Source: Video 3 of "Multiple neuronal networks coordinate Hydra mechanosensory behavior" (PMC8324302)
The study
The authors hold living Hydra vulgaris, a small freshwater cnidarian with a diffuse nerve net, in a microfluidic chamber about 110 µm tall. They press on the body with an air-inflated valve, image calcium in neurons or epitheliomuscular cells, and compare intact animals with animals lacking body regions.

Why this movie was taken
It shows an intact animal under repeated local touch, as a counterpart to a movie without stimulation. Neurons express the calcium sensor GCaMP6s (green, brighter when calcium rises). Widefield imaging at about 16 Hz for 100 min; playback about 100×. The dashed white circle marks the valve (400 µm diameter); the dashed blue outline marks the peduncle (lower stalk) region measured. Below, the grey trace shows valve presses (20 psi, 1 s on, 30 s off, from about 20 to 80 min) and the blue trace shows mean fluorescence in the blue region. Both traces are drawn in full throughout; a vertical grey bar marks current time. No scale bar.

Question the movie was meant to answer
What does neural calcium activity look like, and where, before, during and after repeated local pressing, and does it relate to the timing of the presses?

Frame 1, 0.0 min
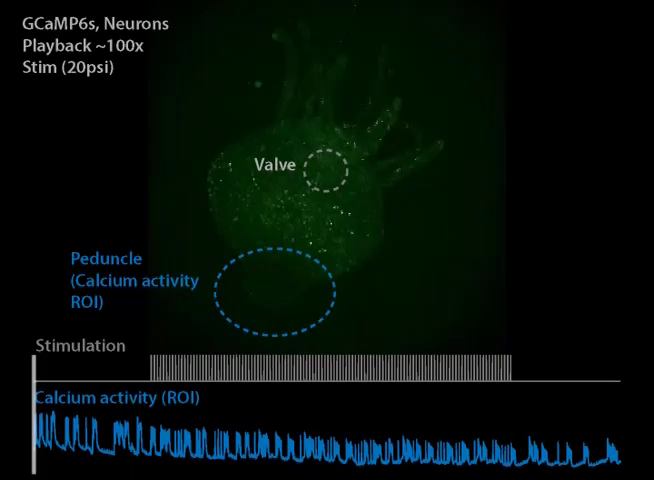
The nerve net of an intact Hydra is being recorded in its unstimulated state, about 20 min before the first press. The animal is a two-layered epithelial tube, with tentacles and mouth at one end and a peduncle and foot at the other. Its neurons spread through both layers without a brain, and the epithelial cells themselves act as muscle. Earlier work found several separate neural circuits; one fires synchronously with each pulse of a longitudinal contraction burst, with prominent activity in the peduncle. Resting animals contract this way spontaneously, so touch must act on an already active system.

The valve will press on the upper body column near the tentacle bases, while calcium is measured in the peduncle, so any response there must travel down the body. GCaMP6s now picks out scattered neurons in the column and tentacles, but the peduncle is almost dark, so its neurons are probably between synchronous firings. A single frame cannot separate active cells from brightly labelled resting ones. The broad, rounded column may reflect partial contraction as well as flattening in the chamber.

The full trace already shows spontaneous peduncle bursts before pressing, more closely spaced activity during it, and separated bursts afterward. Its sinking baseline and peak height may be partly bleaching, so event timing is the safer measure.

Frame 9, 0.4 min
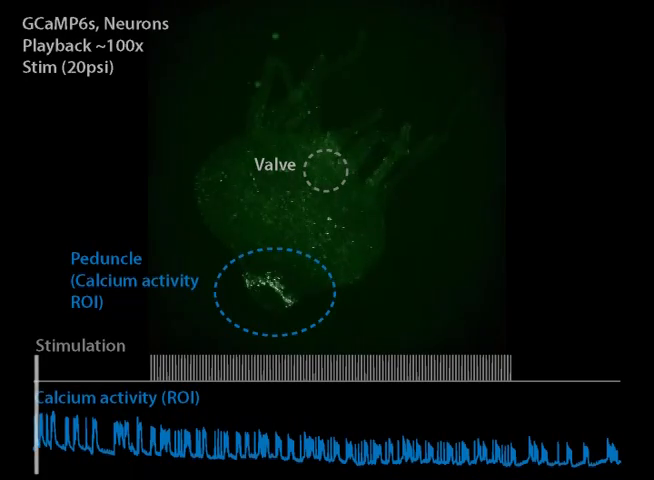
The peduncle neurons have fired together without any touch, about 20 min before the first press. Between 0.2 and 0.4 min their GCaMP6s signal rises from near dark to a dense, bright band of cells across the stalk. Calcium rising in so many neighbours at once suggests a coupled population rather than independent cells. Earlier work in Hydra implicates innexin gap junctions in synchronising peduncle neurons of the contraction circuit, so this is probably a spontaneous contraction pulse or part of a burst.

The tentacles change posture and one flank of the column bulges a little, but clear whole-body shortening is not visible, so contraction itself is not established. Many column and tentacle neurons look dimmer than at 0.2 min. Separate circuits may be alternating, though tissue movement out of focus could also dim them. These widely spaced frames cannot show where the firing began. This event sets the baseline: later peduncle firing need not be touch-evoked.

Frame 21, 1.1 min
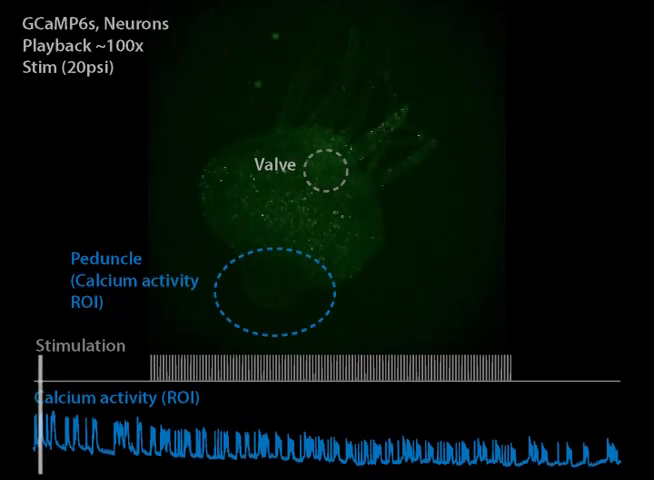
The peduncle neurons have fallen silent together. Their GCaMP6s signal is gone by 0.7 min and still absent at 1.1 min, while the stalk's faint outline stays in place, so calcium fell rather than the tissue moving away. A collective loss within about 15 s fits a firing population whose inputs or pacemaker stopped, with pumps and exchangers then probably clearing calcium. The sampled frames could miss a brief pulse in between.

Scattered column neurons keep flickering, and more are visible now than at 0.4 min. This supports separate circuits, since the column net stays active while the peduncle population rests; in earlier work, rhythmic-potential neurons fire between contraction bursts. The tentacles keep moving without touch. Those nearest the valve reach outward, then one looks shorter with brighter neurons at 1.1 min. That may be local firing during tentacle contraction, or shortening that packs labelled cells closer together.

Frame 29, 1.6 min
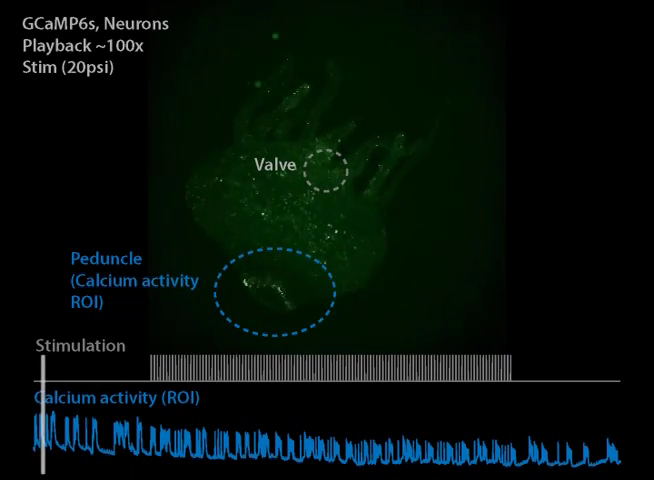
The peduncle neurons have fired together again without touch, and this time the body changes shape in a way that suggests contraction. GCaMP6s signal floods the same curved band of the stalk by 1.3 min, then falls to a thinner, dimmer line of cells that persists to 1.6 min. That tail probably reflects further weaker pulses of a burst, since one brief GCaMP6s transient usually decays within seconds, but slow calcium clearance could contribute.

As the band lights up, the long tentacles shorten and their neurons look brighter, partly perhaps because labelled cells are packed closer. The column's oral margin draws toward the stalk while its flank bulges outward, as expected if epithelial muscle shortens the tube around trapped fluid. Firing and shortening coincide, but these frames cannot show which came first.

Scattered column neurons stay visible during the peduncle event, which weakens my earlier suggestion that the circuits strictly alternate.

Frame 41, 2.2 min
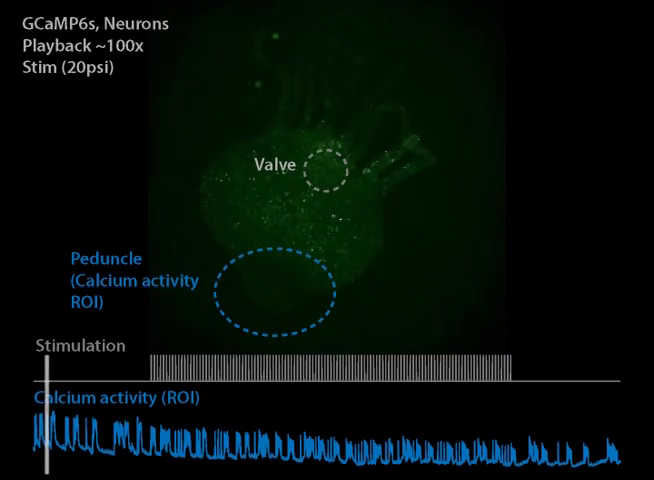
The contraction burst has ended and the body is relaxing. The peduncle population falls silent by 1.7 min and stays dark through 2.2 min. Losing the bright line of cells within roughly 10 s suggests that it reflected late pulses of the burst more than slow calcium clearance. The column then slims as its bulging flank retreats and its oral margin moves away from the stalk, as expected if longitudinal muscle relaxes and trapped fluid redistributes. Scattered column neurons remain bright; in earlier work, one rhythmic-potential circuit accompanies elongation, but these frames cannot identify it here.

The tentacles re-extend by 2.0 min, then those nearest the valve shorten abruptly by 2.1 min and their neurons brighten, while the other group stays extended and the peduncle stays dark. The animal can therefore probably contract tentacles locally without the peduncle circuit, so the tentacle shortening at 1.3 min is weaker evidence for whole-body contraction than the column's change in shape.

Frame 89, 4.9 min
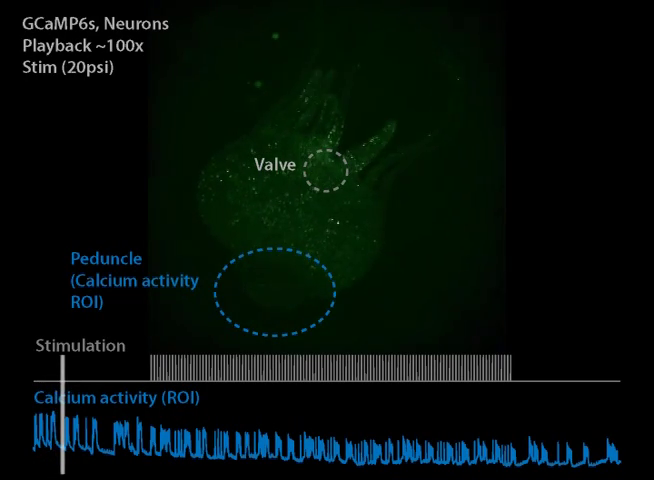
The peduncle neurons have fired in two spontaneous events, a brief one and then a full burst with contraction and relaxation. GCaMP6s lights the band at 2.4 min and is gone by 2.7 min; the band is then bright from 3.1 to 3.6 min, fades unevenly with one half still lit at 3.8 min, and is silent from 4.0 min. A single transient would not normally stay this bright for roughly 30 s, so the cells probably fired repeatedly in the second event. The first came within about 15 s of the tentacle shortening at 2.2 min, so that shortening is weaker evidence for purely local control than I suggested.

At 3.1 min the firing is already strong while some tentacles remain long and the column is little changed. By 3.3 to 3.6 min the tentacles are shorter and the column is about a tenth wider. This order suggests that contraction builds up over successive pulses, with epithelial muscle shortening the body against trapped fluid. The flank retreats and tentacles re-extend by 4.0 min.

At 4.9 min tentacles near the valve are short and thick with bright neurons, after almost a minute of peduncle silence, which better supports separate local control. The bursts are unevenly spaced, so single coincidences with later presses will not show an evoked response.

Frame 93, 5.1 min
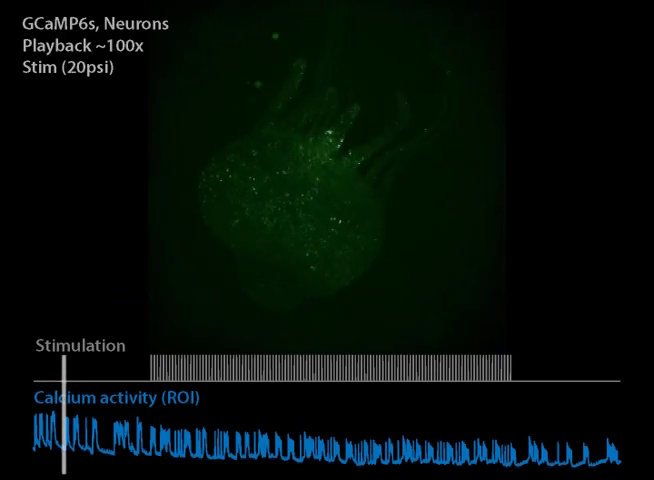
The tentacles near the valve have relaxed with the peduncle still dark. At 4.9 min one of these tentacles was short and thick with bright neurons; by 5.1 min the group is longer, thinner and dimmer. Release of local muscle contraction probably explains the lengthening, and spreading of labelled cells along the tentacle could account for part of the dimming.

The cluster of neurons at the tentacle bases was already bright at 4.9 min and is at most slightly brighter now; it stands out more partly because the drawn valve outline no longer covers its edge. It could be a local oral circuit firing, since earlier work describes a subtentacle network that fires as the oral end bends, but no clear bend is visible here, and strong labelling or crowding at the tentacle bases would look the same. It lies where the valve will press, yet pressing has not begun, so similar brightness there later would not by itself show a touch response.

The column keeps its shape, and several of its neurons stay bright in the same places, so some may be strongly labelled cells rather than active ones.

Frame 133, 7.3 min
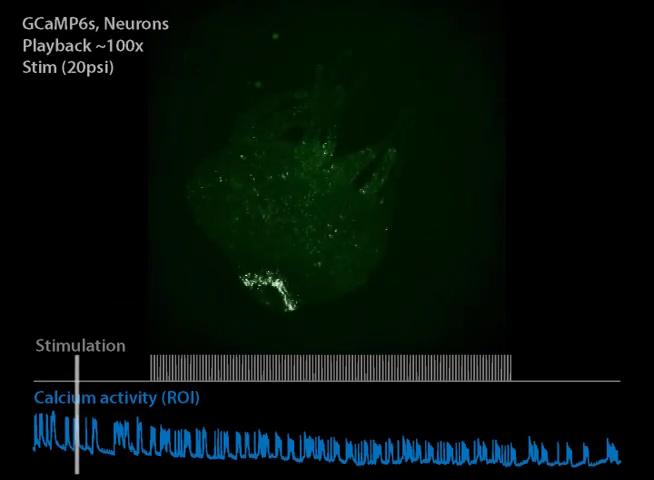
The peduncle neurons have run through one spontaneous burst, rested and begun firing again, still without touch. GCaMP6s shows them firing strongly at 5.5 min, more weakly at 5.8 min, silent from 6.2 to 6.9 min and bright together again at 7.3 min. An irregular internal rhythm could produce this, with a pacemaker or slowly recovering excitability setting each pause.

At 5.5 min the column has hardly changed. Its flank bulges slightly by 5.8 min and stays out at 6.2 min, after the peduncle goes dark, then retreats by 6.6 min. Muscle shortening thus probably builds late and outlasts the firing. At 7.3 min the column is broad again and the tentacles nearest the valve are shorter, with brighter neurons, as expected of a contraction already under way.

The neurons at the tentacle bases stay bright through both peduncle states, so the local firing I suggested at 5.1 min is less likely than strong labelling or crowded cells, though sustained activity remains possible.

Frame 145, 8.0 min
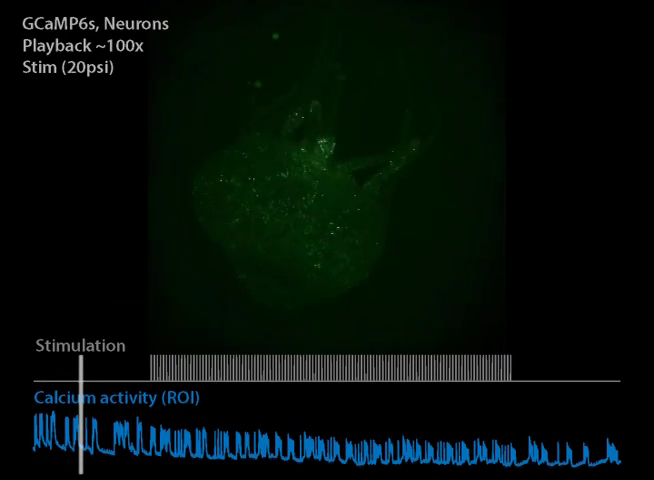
The burst already under way at 7.3 min has ended, and the peduncle population has returned to rest. Its neurons still fire together at 7.4 min, but by 7.8 min only a small group at one edge of the stalk keeps a raised GCaMP6s signal, and this fades almost completely by 8.0 min. The shutdown is therefore not perfectly uniform: those cells may have fired last, clear calcium more slowly or belong to another circuit.

The column stays broad at 7.8 min and its flank draws in slightly afterward, in line with muscle tension outlasting neural firing. The outer tentacles near the valve are longer and thinner by 7.8 min, so they probably relax sooner.

Neurons at the tentacle bases now form a brighter, tighter cluster while the peduncle is dark, and an adjacent tentacle looks short with bright cells at 7.9 min. This partly revives local oral firing as an explanation, although contraction packing labelled cells together remains equally plausible.

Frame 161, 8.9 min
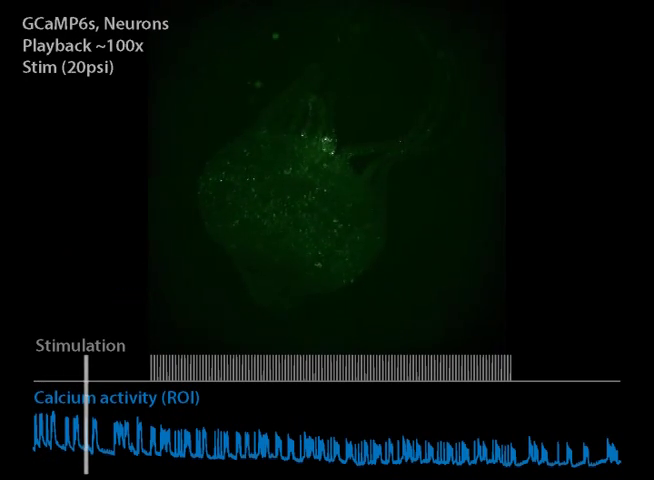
The peduncle population is resting after its burst while the body relaxes. Its neurons are dark in every sampled frame from 8.2 to 8.9 min, but the trace places a narrow, isolated peak close to 8.9 min, so a brief pulse was probably missed or is about to come. If it is neural, the circuit can fire single pulses outside full bursts without touch, which would be easy to mistake for a response once pressing starts.

The column's bulging flank keeps drawing in slowly, as expected if longitudinal muscle tension decays over tens of seconds. The outer tentacles change faster: one is thick with bright neurons again at 8.4 min, then long, thin and dim from 8.6 min, supporting separate local control.

The neurons at the tentacle bases stay bright, forming a compact cluster at 8.6 and 8.9 min as those tentacles extend. Packing by tentacle contraction thus explains them less well, leaving sustained local firing, strong labelling or a change in focus. Column neurons remain visible throughout.

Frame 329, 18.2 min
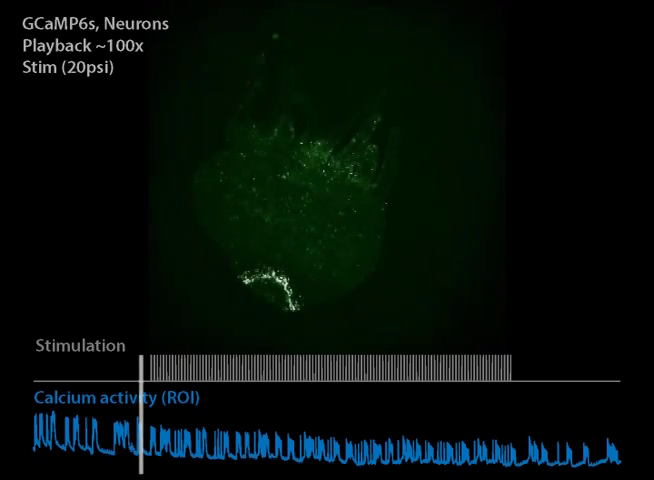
The peduncle circuit is in another spontaneous burst, about 1.6 min before the first press, and its untouched rhythm is very irregular. Since 8.9 min the trace shows a short burst near 10 min, about 3 min of quiet, and a long cluster of pulses from nearly 14 min. The end of that cluster is visible as GCaMP6s fades patchily at 16.2 min and disappears by about 16.5 min. About a minute of silence follows, then the same neurons fire together from 17.8 min, dim at 18.0 min and brighten at 18.2 min, as expected of repeated pulses. Excitability that drifts over minutes could produce such variable rests.

During the silence the tentacles lengthen; as firing returns, they shorten and neurons around their bases brighten, probably through contraction and crowding, with local firing possible. The cluster seen there at 8.9 min is dimmer but still distinct, both in the silence and beside these newly bright cells, so strong labelling of a fixed group remains a good explanation for it. Column neurons dim during the silence and partly brighten again with the burst, either because some join the firing or because contraction packs them closer.

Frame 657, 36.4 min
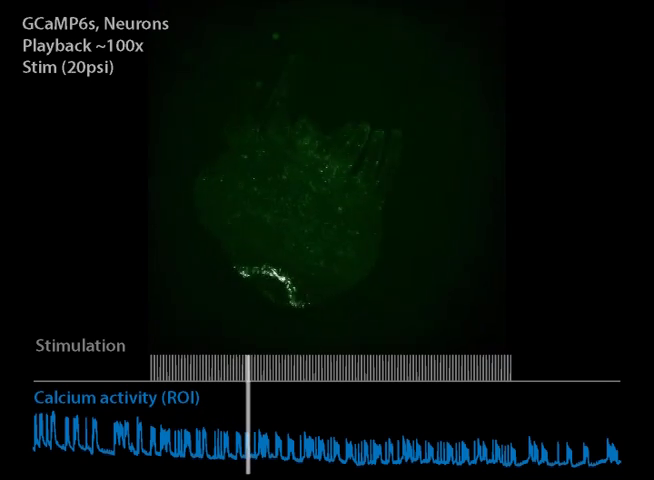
About 16 min into pressing, the contraction circuit fires more often than before, and its firing is now tied to the presses. The same band of peduncle neurons is active as in the untouched animal. Since pressing began, the trace has no rest much longer than 1 min, against nearly 3 min at 11 to 14 min, and near 24 to 25 and 31 to 32 min it shows narrow pulses about half a minute apart, the interval between presses. The presses probably excite mechanosensitive cells whose signal spreads down the nerve net to the peduncle.

The neurons are silent at 34.2 and 34.4 min, then begin firing at 34.7 min, within a few seconds of a press; they stay active to 35.3 min, are dark from 35.6 to 36.0 min, and start again at 36.2 min, again just after a press. Yet the press near 35.7 min comes during silence and leaves none of the next sampled frames lit. Touch therefore seems to raise the chance that a burst starts at that moment, and does not drive one every time.

Twice, firing appears while tentacles are still long, followed by tentacle shortening and column broadening, strengthening the earlier firing-before-contraction order. The body still relaxes between bursts. Dimmer column neurons may reflect bleaching.

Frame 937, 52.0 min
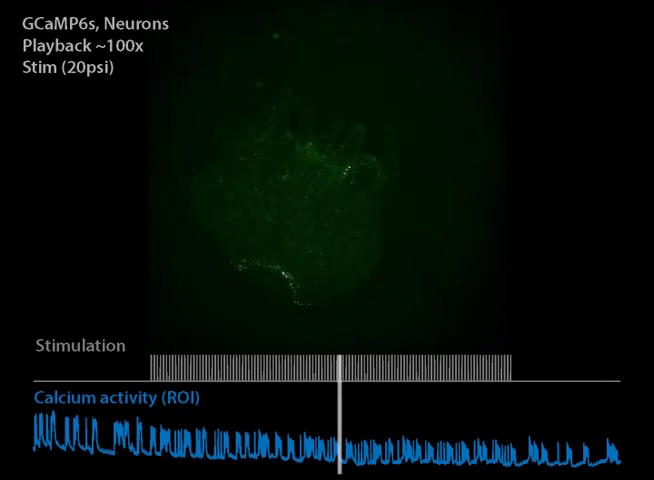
About 32 min into pressing, the peduncle circuit still fires often and still follows the presses, so half an hour of touch has not obviously silenced or fatigued it. At 50.2 min the valve visibly dims the pressed tissue and the whole peduncle band lights in the same frame, although it was dark 13 s earlier; it is dark again by 50.4 min. Such a brief response fits one pulse relayed down the nerve net. A longer event begins at 51.3 min, a few seconds after another press, and lasts through 52.0 min.

The trace mixes broad bursts with trains of narrow pulses about half a minute apart. A single press can therefore probably trigger a single pulse, with bursts building on this when the circuit is more excitable.

The brief event leaves the column's shape nearly unchanged, whereas the longer one comes with a column about a tenth wider and shorter tentacles, supporting contraction that builds over successive pulses. The same curved band lights up both times, more dimly than at 36.4 min. Bleaching probably contributes, and shorter bursts may let less calcium accumulate. Bright cells beside the tentacle bases at 52.0 min accompany this shortening, so crowding could explain them as well as a local response.

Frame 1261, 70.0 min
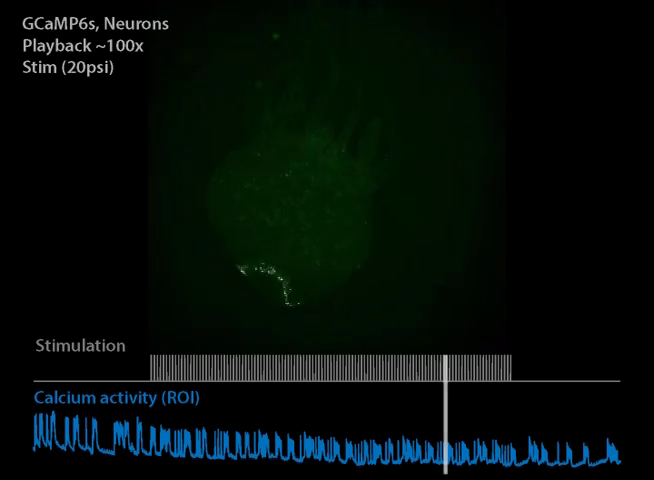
About 50 min into pressing, the contraction circuit can still be recruited strongly, so repeated touch has not worn it out. The peduncle band is bright at 67.8 min, weaker at 68.0 min, and mostly dark from 68.4 to 69.8 min apart from a faint glow at one end at 69.6 min, a few seconds after a press. It is then bright along its whole length at 70.0 min, within about 2 s of the next press.

Three presses fall within the dark span, so a press does not reliably produce sustained firing. It may still produce a brief response that falls between samples: the trace shows narrow peaks there about half a minute apart, matching the press interval. Single pulses to touch, with full bursts only sometimes, would explain both observations, as if the circuit needs time to recover before a burst can build.

The column is broad during the first event, slims once firing stops, and is still slim at 70.0 min, again consistent with firing preceding contraction. The band now looks brighter than at 52.0 min, so its dimness then probably reflected a weaker burst phase more than bleaching, as I had suggested. Column neurons remain faint, whether from bleaching, focus or lower activity.

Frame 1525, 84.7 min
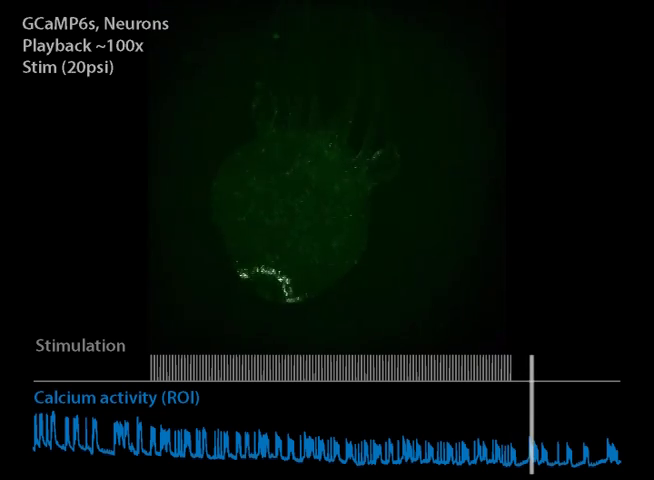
With the presses over for about 3 min, the contraction circuit has returned to long rests broken by strong spontaneous bursts. The peduncle neurons are dark from 82.4 to 84.4 min, where the trace shows only a slow creep of its baseline, then their GCaMP6s signal fills the same band at 84.7 min. A silence of about 2 min resembles the untouched rest near 11 to 14 min and is absent from the pressing period, when rests lasted little more than a minute. The change at the end of touch makes slow drift a weaker explanation for the frequent firing: presses probably cut those rests short, though one animal with an irregular rhythm cannot prove it.

The new burst is bright, so the circuit is not exhausted; rest may have restored its excitability. During the silence the column's bulging flank draws in steadily and the column narrows by almost a fifth, as expected of slowly relaxing muscle. At 84.7 min the column has only begun to widen, by about a tenth, although calcium is already high, again placing the start of firing before full contraction. Neurons in curled tentacles already look brighter, through local firing or crowding.

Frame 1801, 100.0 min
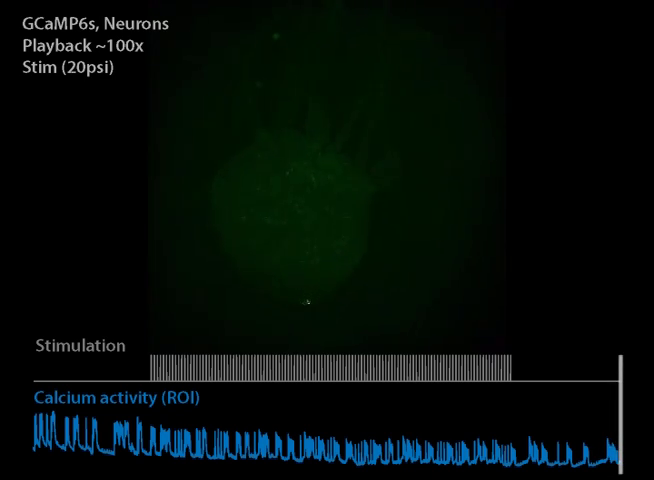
The contraction circuit ends the recording in its untouched pattern, nearly 19 min after the presses stopped. Since 84.7 min the trace shows a close group of events up to about 87.5 min, then separated ones with quiet gaps of roughly 1 to 3 min, strengthening the idea that touch had been cutting long rests short. Yet the peduncle neurons also fire twice in quick succession here: their GCaMP6s signal is strong at 98.2 min, gone at 98.7 min, then returns to a second peak at 99.1 min. Short intervals therefore need no touch; what was special about pressing was that the longest rests disappeared and that firing began just after presses.

The column broadens with each firing and stays broad at 99.6 min while the band fades, then slims by 100.0 min, as expected if muscle tension outlasts firing. A few cells at one end of the band remain bright to the last frame. They lie at the opposite end from those that lingered at 7.8 min, so they are not one special group of slow cells; the band probably shuts down unevenly, with a different end last in different bursts. One animal cannot exclude coincidental slow drift in how often the circuit fires.

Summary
The peduncle neurons act as one coupled population. They light up together in GCaMP6s, rest, then fire again without needing touch (0.4, 1.3, 2.4, 3.1-3.6, 5.5 and 7.3 min). Longer bursts were usually followed by tentacle shortening and broadening of the column; column width followed peduncle calcium by about 13 s, one sampling step, and outlasted it. This fits epithelial muscle shortening the body around trapped fluid. Earlier work links these neurons to contraction bursts [PMC11452936] and to gap-junction coupling [PMC3882753]. Column neurons stayed visible while the peduncle was dark, and tentacles sometimes shortened alone (4.9, 8.4 min).

The untouched rhythm was irregular, including about 3 min of quiet near 11-14 min. During pressing, separate events rose from about 4.6 to 7 per 10 min and rests lasted little more than a minute, but the share of time spent active rose only slightly. Broad bursts alternated with trains of narrow pulses half a minute apart. Strong recruitment persisted at 36.4 and 70.0 min, so the circuit was not exhausted. After pressing, rests of up to nearly 3 min returned. Touch probably excites an already rhythmic circuit, starting pulses early and cutting its long rests short.

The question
The movie largely answers it. Peduncle neurons fire collectively before, during and after pressing, while scattered column and tentacle neurons vary separately. Firing relates to the presses: during pressing the peduncle signal carries a 31 s rhythm equal to the press interval, absent before and after and in the authors' unstimulated intact animal. Peduncle neurons were active in 63% of frames taken 1-5 s after a press, against 31% late in the interval. When they had been silent 13 s before, 21 of 36 new firings fell from 2 s before to 6 s after the estimated press, where about 11 were expected. Visible examples are 34.7, 36.2, 50.2 and 70.0 min.

The coupling is not one to one. Some presses found the band silent and left it so (35.7, 80.9 min), and much firing remains spontaneous. Press times are known here only to within a few seconds, so true latency cannot be given; the raw 16 Hz trace aligned to valve onset would supply it. The longest rests are weaker evidence, since the unstimulated animal rarely rested beyond 2 min.

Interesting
1. Within bursts the lit band usually shifts toward the column (about four steps in five), and it lies roughly 100 µm nearer the column in the second half of the recording. Contraction probably pulls the firing cells orally, with slower posture change between bursts; spreading activity is an alternative. The shift is clear, its cause is not. Tracking the same neurons with a calcium-insensitive label at full frame rate would separate them.

2. The band does not always switch on or off evenly. A few cells stay lit at one end at 7.8 min, at the opposite end at 100.0 min, and one part alone is lit at 3.8, 48.4, 68.2 and 69.6 min. Because the place changes, one slow or separate group is unlikely; firing may end at a different place in each burst, or only part of the population may be recruited. Single-cell traces at full frame rate would test this.

3. Tentacles shorten, with bright neurons, while the peduncle is dark (4.9, 8.4 min). Local oral control is likely, but crowding of cells could explain the brightness. At 2.2 min the same sight came within about 15 s of peduncle firing, so some cases may belong to a wider event. Imaging neurons and muscle together, or isolating tentacles, would test it.

